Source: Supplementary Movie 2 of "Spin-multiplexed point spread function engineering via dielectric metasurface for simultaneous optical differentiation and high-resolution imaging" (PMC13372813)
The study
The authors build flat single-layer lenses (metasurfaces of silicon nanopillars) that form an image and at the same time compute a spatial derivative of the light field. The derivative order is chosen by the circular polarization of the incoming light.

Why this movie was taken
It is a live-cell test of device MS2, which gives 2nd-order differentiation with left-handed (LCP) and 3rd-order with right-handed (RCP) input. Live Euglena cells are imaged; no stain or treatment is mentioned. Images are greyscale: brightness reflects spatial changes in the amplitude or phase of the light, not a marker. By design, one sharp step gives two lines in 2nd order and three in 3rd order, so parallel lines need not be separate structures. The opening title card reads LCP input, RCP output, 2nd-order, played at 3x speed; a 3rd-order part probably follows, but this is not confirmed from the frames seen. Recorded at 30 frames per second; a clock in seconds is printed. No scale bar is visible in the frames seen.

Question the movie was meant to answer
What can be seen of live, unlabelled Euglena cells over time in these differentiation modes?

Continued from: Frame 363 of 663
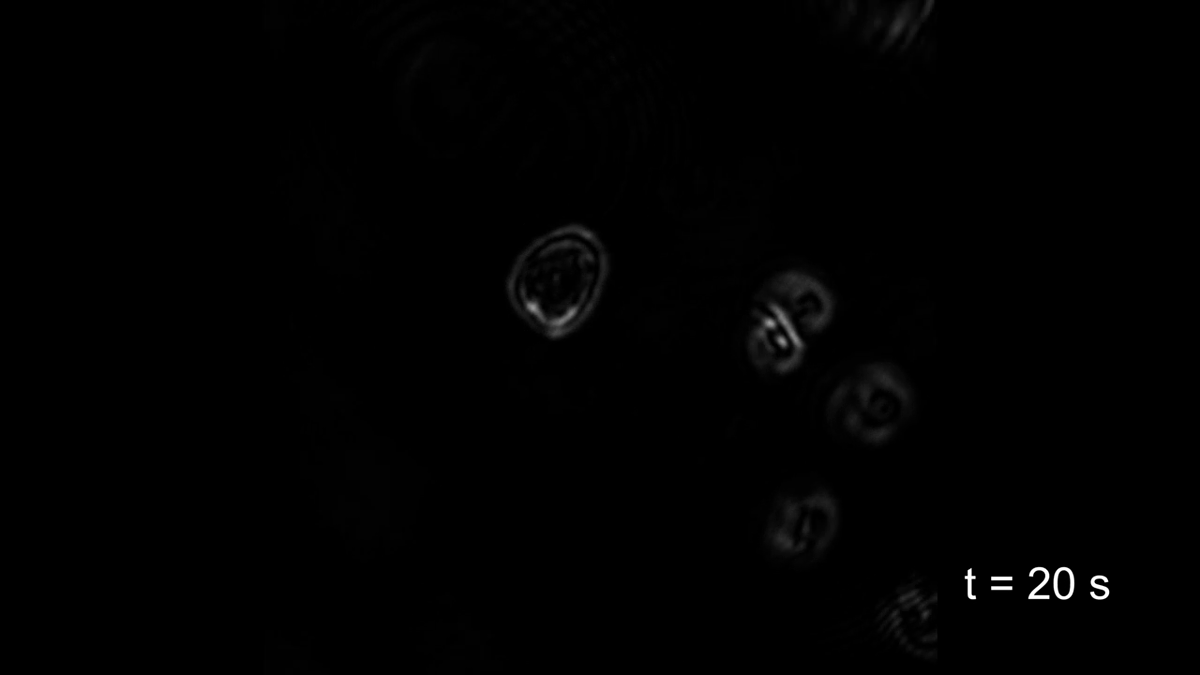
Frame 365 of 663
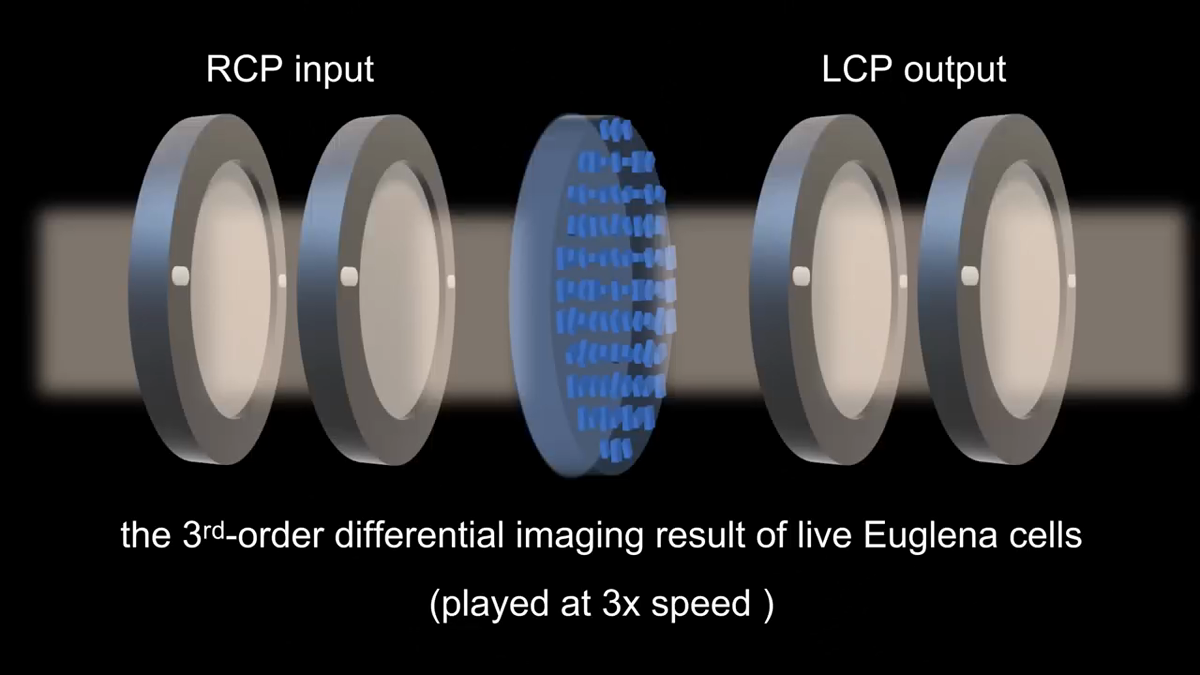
The Euglena cells leave view because the recording is cut, so their disappearance is neither swimming nor a response. The oval was last seen at 20 s as a tilted, angular shape, and how its fourth shape change ended is unknown; nor can it be said whether the apposed pair later separated. A new card announces live cells in 3rd-order mode with right-handed input, confirming that a second part follows.

Nothing yet shows whether it will contain the same cells or continue directly in time, so different shapes there would not by themselves mean that these cells changed. A sharp pellicle boundary should now give three lines rather than two, which would not be an extra layer. The stronger biological test is whether cells again round up and lengthen at constant area over seconds, because metaboly should not depend on the derivative order used to see it.

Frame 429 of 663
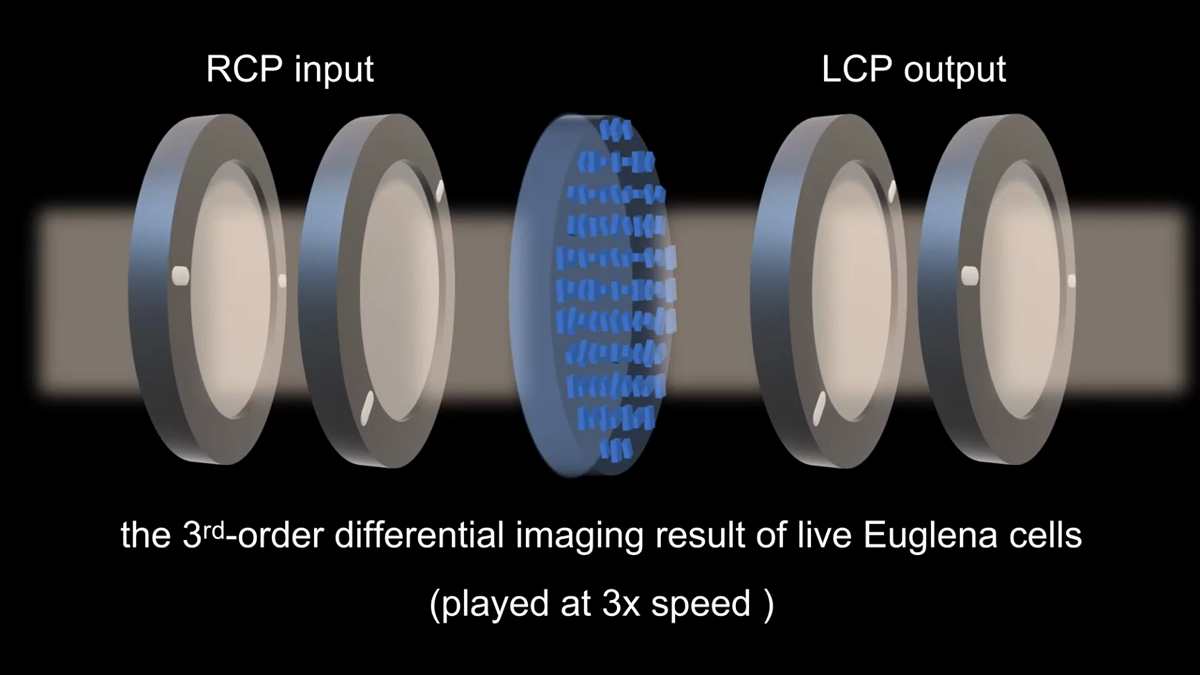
No Euglena cell is in view during this interval, so it adds nothing on swimming or metaboly, and the fate of the oval and the apposed pair remains unknown. Only the two inner optical elements of the drawing turn, presumably to select right-handed input and left-handed output.

That switch is unlikely to steer the cells. From other work, Euglena can orient to the plane of linearly polarized light, because its photoreceptor pigments are aligned in the cell, but circular light has no preferred plane in the field. The card also does not show whether the cells lie before or after these elements, so they may never meet the switched light. If cells behave differently in the second part, different individuals, a later time or prolonged exposure to the imaging light would be likelier reasons than the handedness itself.

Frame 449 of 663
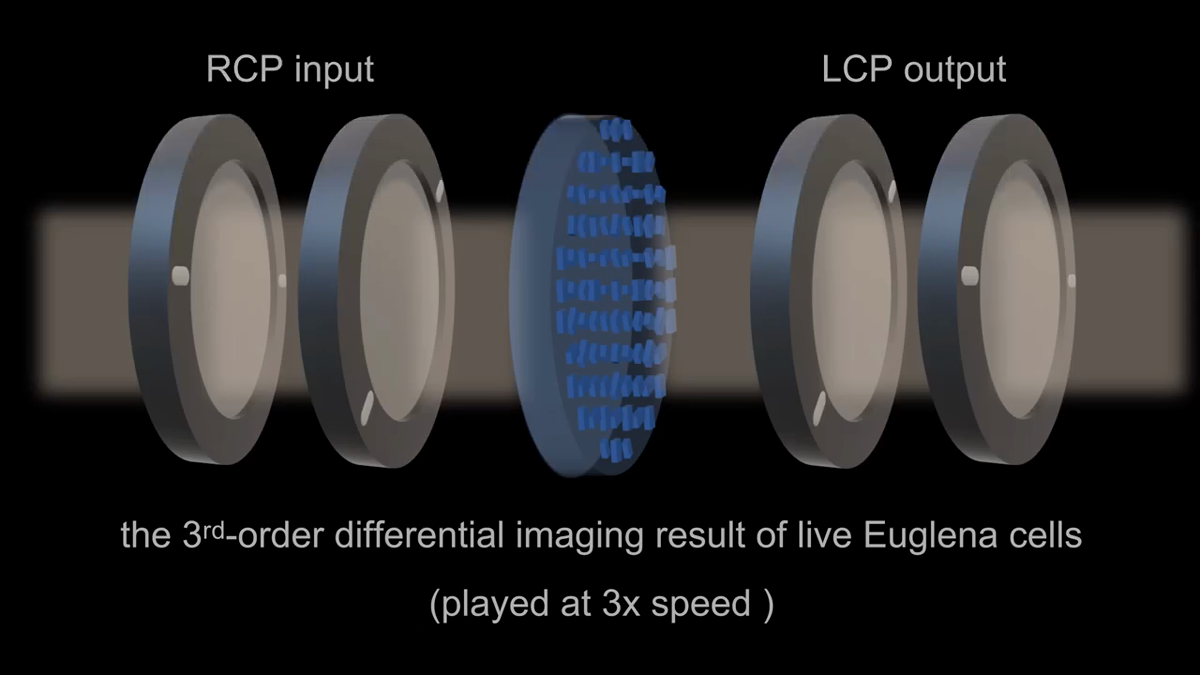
No Euglena cell is in view yet, so whether the cells in the 3rd-order part are swimming, rounding or resting is still unknown. The title card only dims as a whole with its drawn parts still, probably a fade before the second recording and not a drop in the light reaching the cells.

What sets off metaboly will matter when cells return. From other work, Euglena gracilis swimming freely tends to keep a spindle shape, but switches to large body deformations when closely confined, and strong light or mechanical disturbance can also make it round up. The oval's repeated shape changes could therefore reflect a shallow sample chamber or the imaging light, neither of which is described here. Many cells rounding together would point to a shared stress, whereas isolated deforming cells beside swimming spindles would suggest local contact or differences between individuals.

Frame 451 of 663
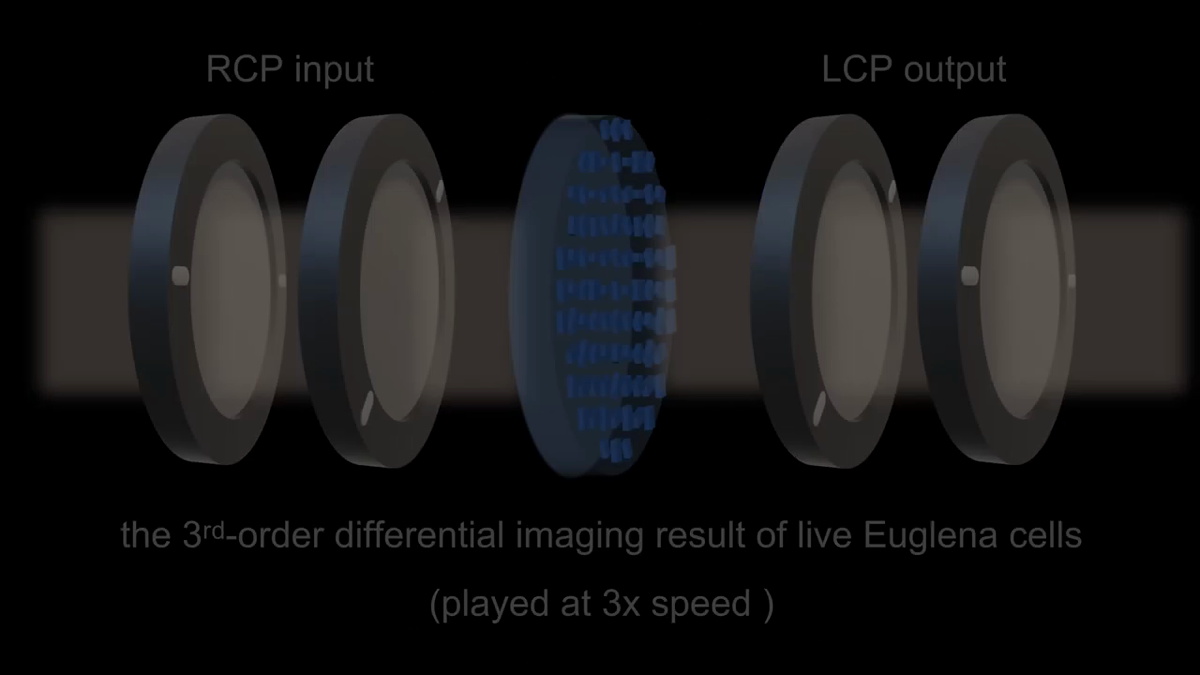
The Euglena cells are still out of view, so swimming, rounding and rest remain unjudged for the 3rd-order part. The title card has only dimmed further and evenly, which supports the fade already described and gives no sign of a light change at the cells.

If closely paired bodies appear next, their history will matter more than the line between them. From other work, Euglena divides lengthwise, with a furrow that starts at the flagellar end and passes backward between two sets of pellicle strips, usually over many minutes or longer. A clip of a few tens of seconds would therefore probably catch only a fragment of division. Two cells joined along their length or at the rear would be compatible with it, whereas bodies that come together or slide freely past each other would point to contact or overlap in depth.

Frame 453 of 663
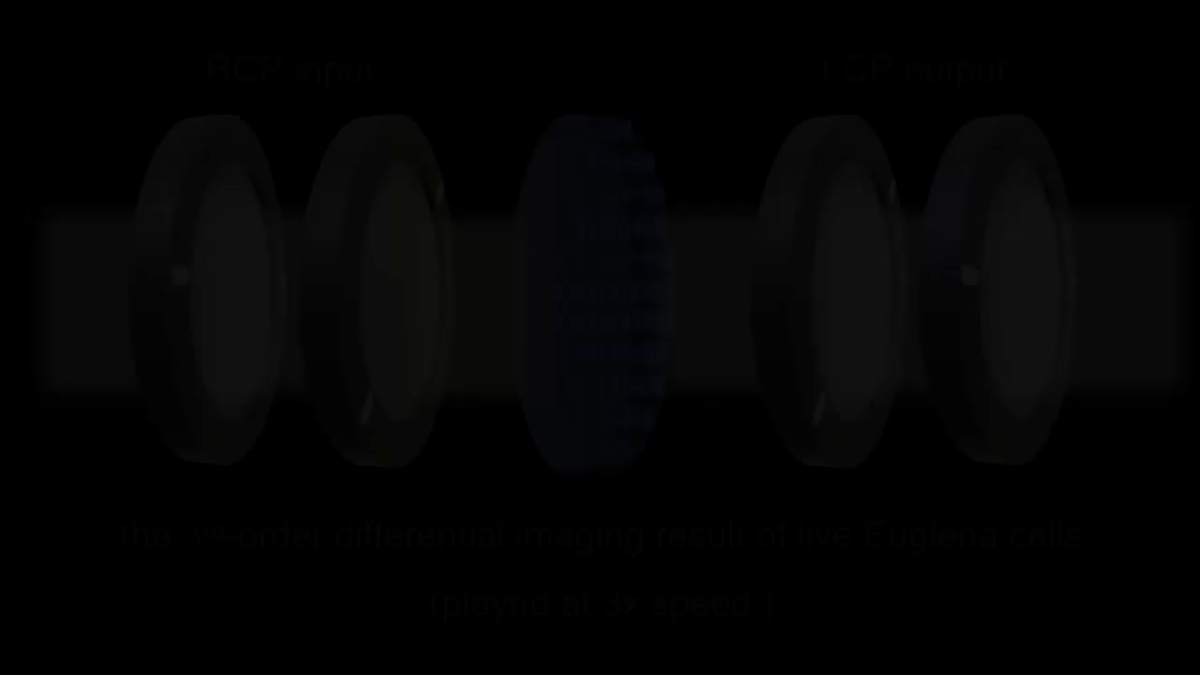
No Euglena cell has come into view, so the 3rd-order part still offers nothing on swimming, rounding or internal movement. The title card has faded almost to black with its drawn parts in place, which completes the fade already described and says nothing about the light reaching the cells.

One internal process to watch for is water balance. From other work, Euglena in fresh water gains water by osmosis, and a contractile vacuole near the front collects it and empties into the flagellar pocket, typically every few tens of seconds. A clear round patch that grows at one end of a cell and then vanishes abruptly at the same place would fit that cycle, and would also mark the front. A patch that merely shifts among the granules would more likely reflect rolling or moving cytoplasm. A clip as short as the first might catch only one emptying, or none.

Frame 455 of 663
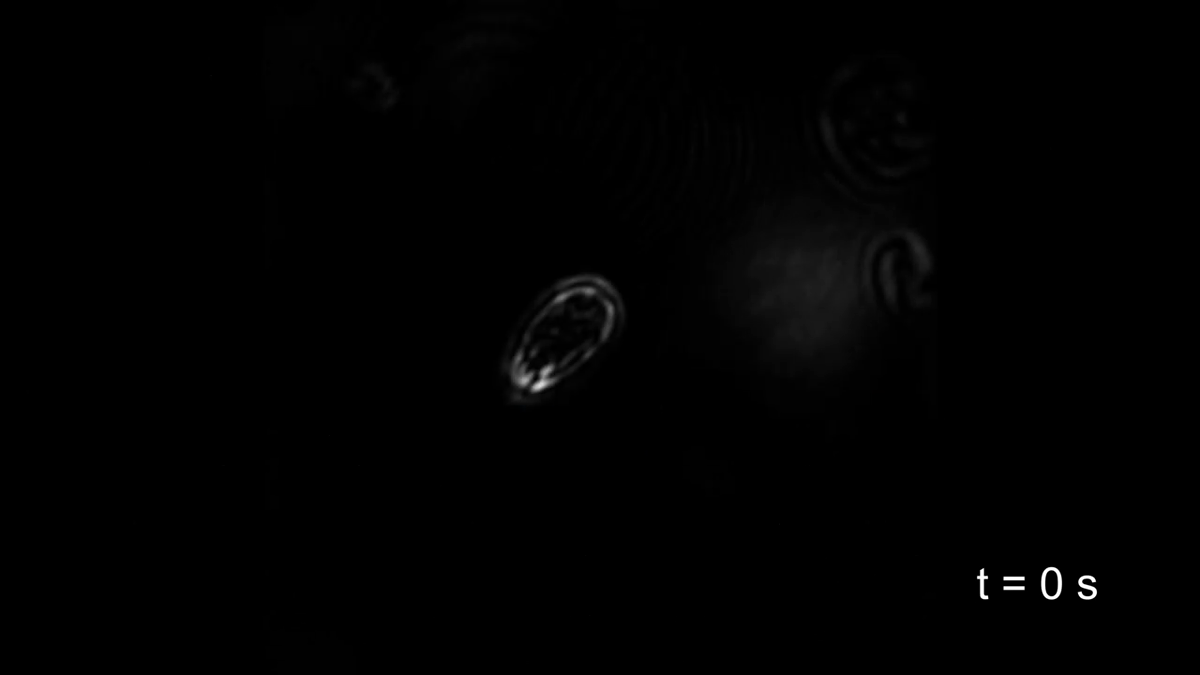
The Euglena cells return at a new clock zero, and the sharpest is a moderately elongated oval, a shape that either a part-contracted pellicle or a tilted spindle could give. Its nested outlines fit the extra lines expected in 3rd order, so they need not be layers of the cell. Contrast is strongest at one narrower end, where plastids, paramylon granules or the crowded flagellar pocket region could lie, but this alone does not mark the front. Fine specks fill a quieter interior, and no clear vacuole or flagellum can be made out.

A rounder, speckled body and a smaller one sit at the edge of the field, with a faint small body far off; their weaker contrast suggests other depths. The large diffuse patch is probably stray light in the optics and not a cell, while the ripples may come from out-of-focus bodies. The arrangement differs from the first part's last view, so these may be different cells, and movement cannot yet be judged.

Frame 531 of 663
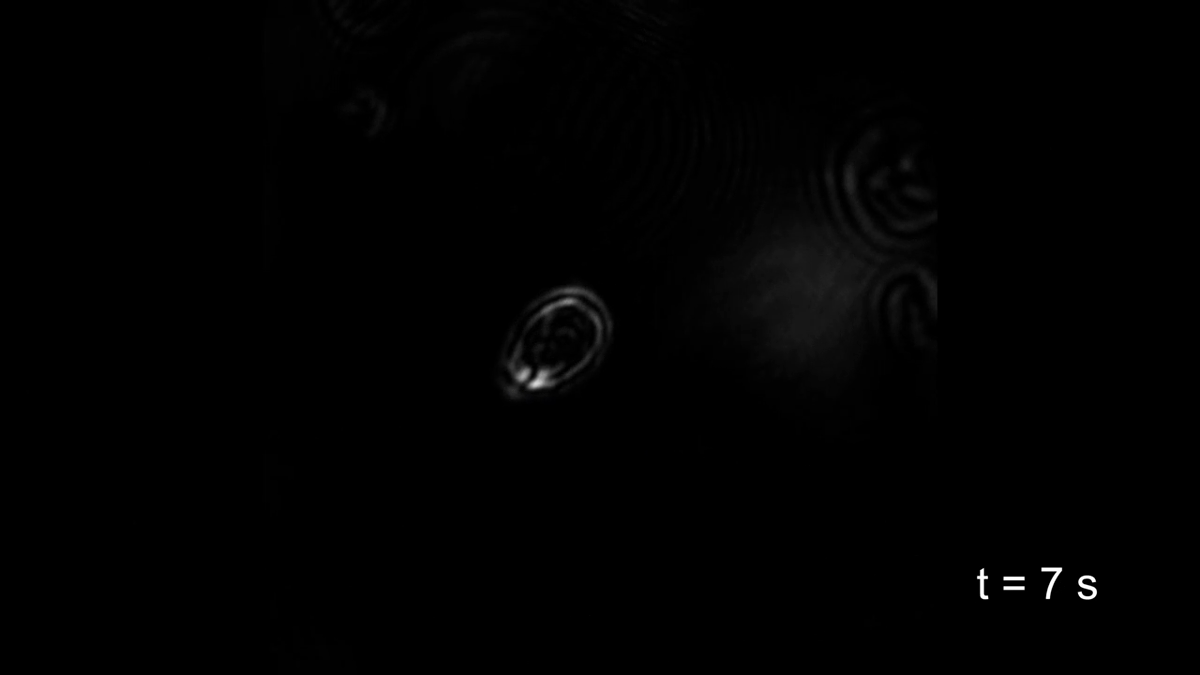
The sharp Euglena cell rounds up slowly, probably by metaboly, so active shape change is also visible in 3rd-order mode. It keeps its oval until just after 2 s, becomes a teardrop by 3 s as the half away from the strong-contrast end swells, then shortens into a broad oval by 7 s. Widening while shortening fits pellicle strips sliding around a nearly fixed volume, though some tilting is possible. Its rounding takes seconds, unlike the abrupt shortenings in the first part.

The narrow end hardly moves while the other end draws toward it, so that end may be lightly attached or less deformable. The paired strong spots there persist around a dark cleft. The cleft could be the flagellar pocket opening, but diffraction between two dense bodies would look similar.

A small round body swims in at about 3.4 s, passes close to the oval's broad end at 4 s and leaves view by about 5 s, at nearly three oval lengths per second. The oval had begun to shorten a second before it came into view, so this passage did not start the change. The swimmer is small enough that it need not be Euglena.

The two edge cells and the faint distant body move slowly the same way, suggesting drift that the oval largely escapes.

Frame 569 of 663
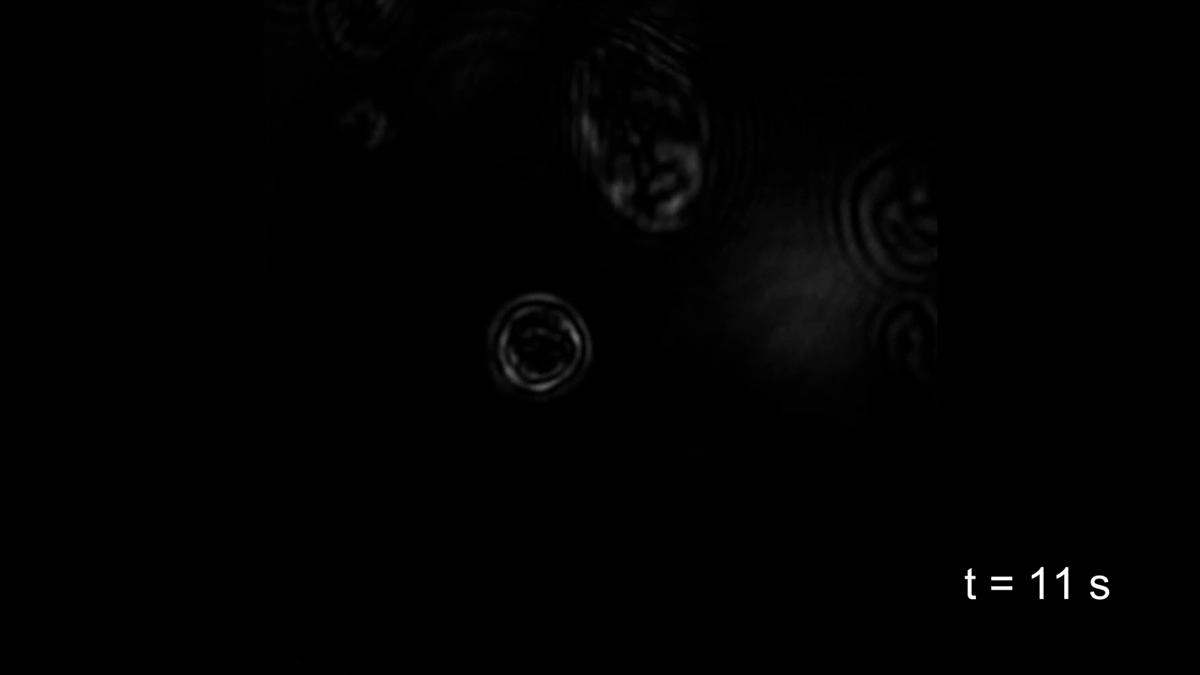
The sharp Euglena cell completes its rounding, now quickly: its length holds until nearly 9 s, falls by about a sixth within the next second, and the cell is close to circular from about 10.5 s to 11 s. Width grows by roughly a sixth over this phase as length falls by nearly a quarter, as expected when pellicle strips slide around a fixed volume, and more than tipping end-on alone should give. So the slow rounding ends in an abrupt step like those of the first part. The strong spots and cleft at its narrow end fade by 9 s, before the outline is round, which suggests that turning or internal rearrangement contributes. Their loss weakens the flagellar-pocket reading of the cleft, while that side of the cell still shifts less than the retracting one.

A much larger, elongated cell enters within about 0.6 s, advancing at least its own visible length. That far exceeds the continuing drift of the edge cells, so it is probably swimming. Because it arrives after the rounding, contact with it cannot have triggered that change. Its dense internal patches are probably plastids or paramylon, most prominent toward the inward-facing end.

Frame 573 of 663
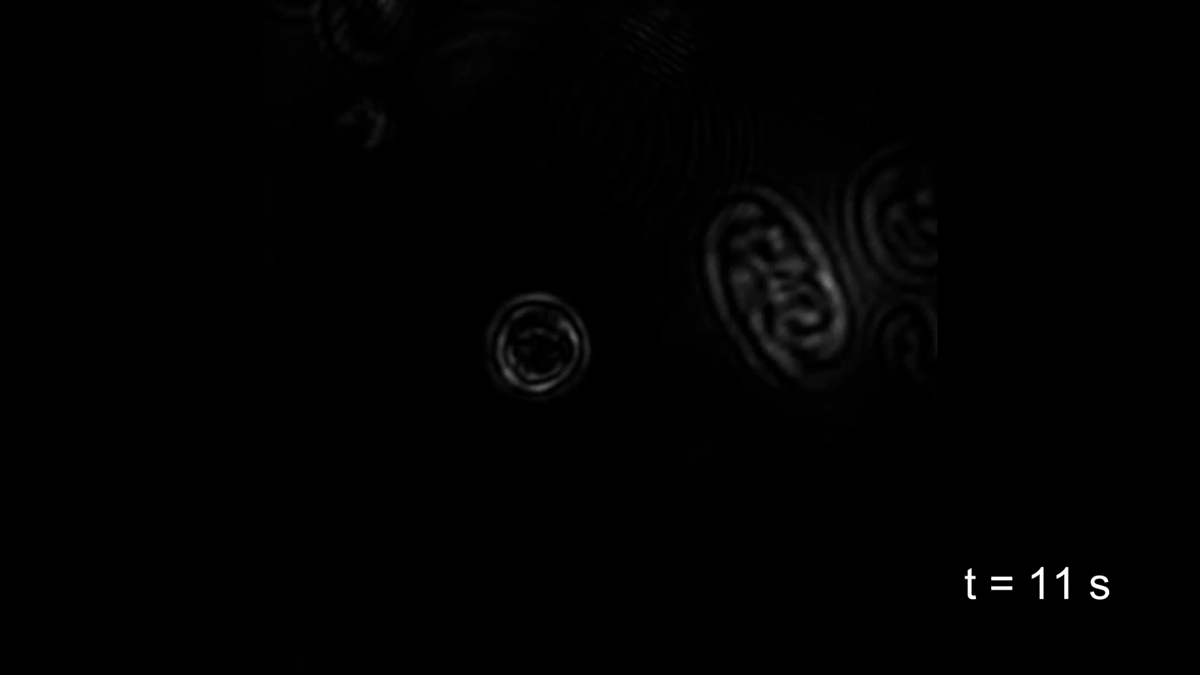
The large Euglena cell is now clearly swimming. While the clock still reads 11 s, it advances roughly its own length past the rounded cell toward the two edge cells, which barely move, so flow cannot account for this. It keeps its oval outline, as expected when a flagellum moves a body of fairly fixed shape, and shows none of the lengthening or rounding of metaboly. No flagellum can be seen.

The long axis swings well over to one side and then largely back as the cell advances, while the same end appears to lead. This fits the wobble of a swimmer that rolls along a helical path, though a steering turn is possible from so few positions. The internal pattern changes completely, as rolling would produce by bringing different plastids and granules into focus; a change in depth may add to this.

The rounded cell stays round and in place as the swimmer passes. Thus a deformed cell and a swimmer coexist, which argues against a shared stress rounding every cell.

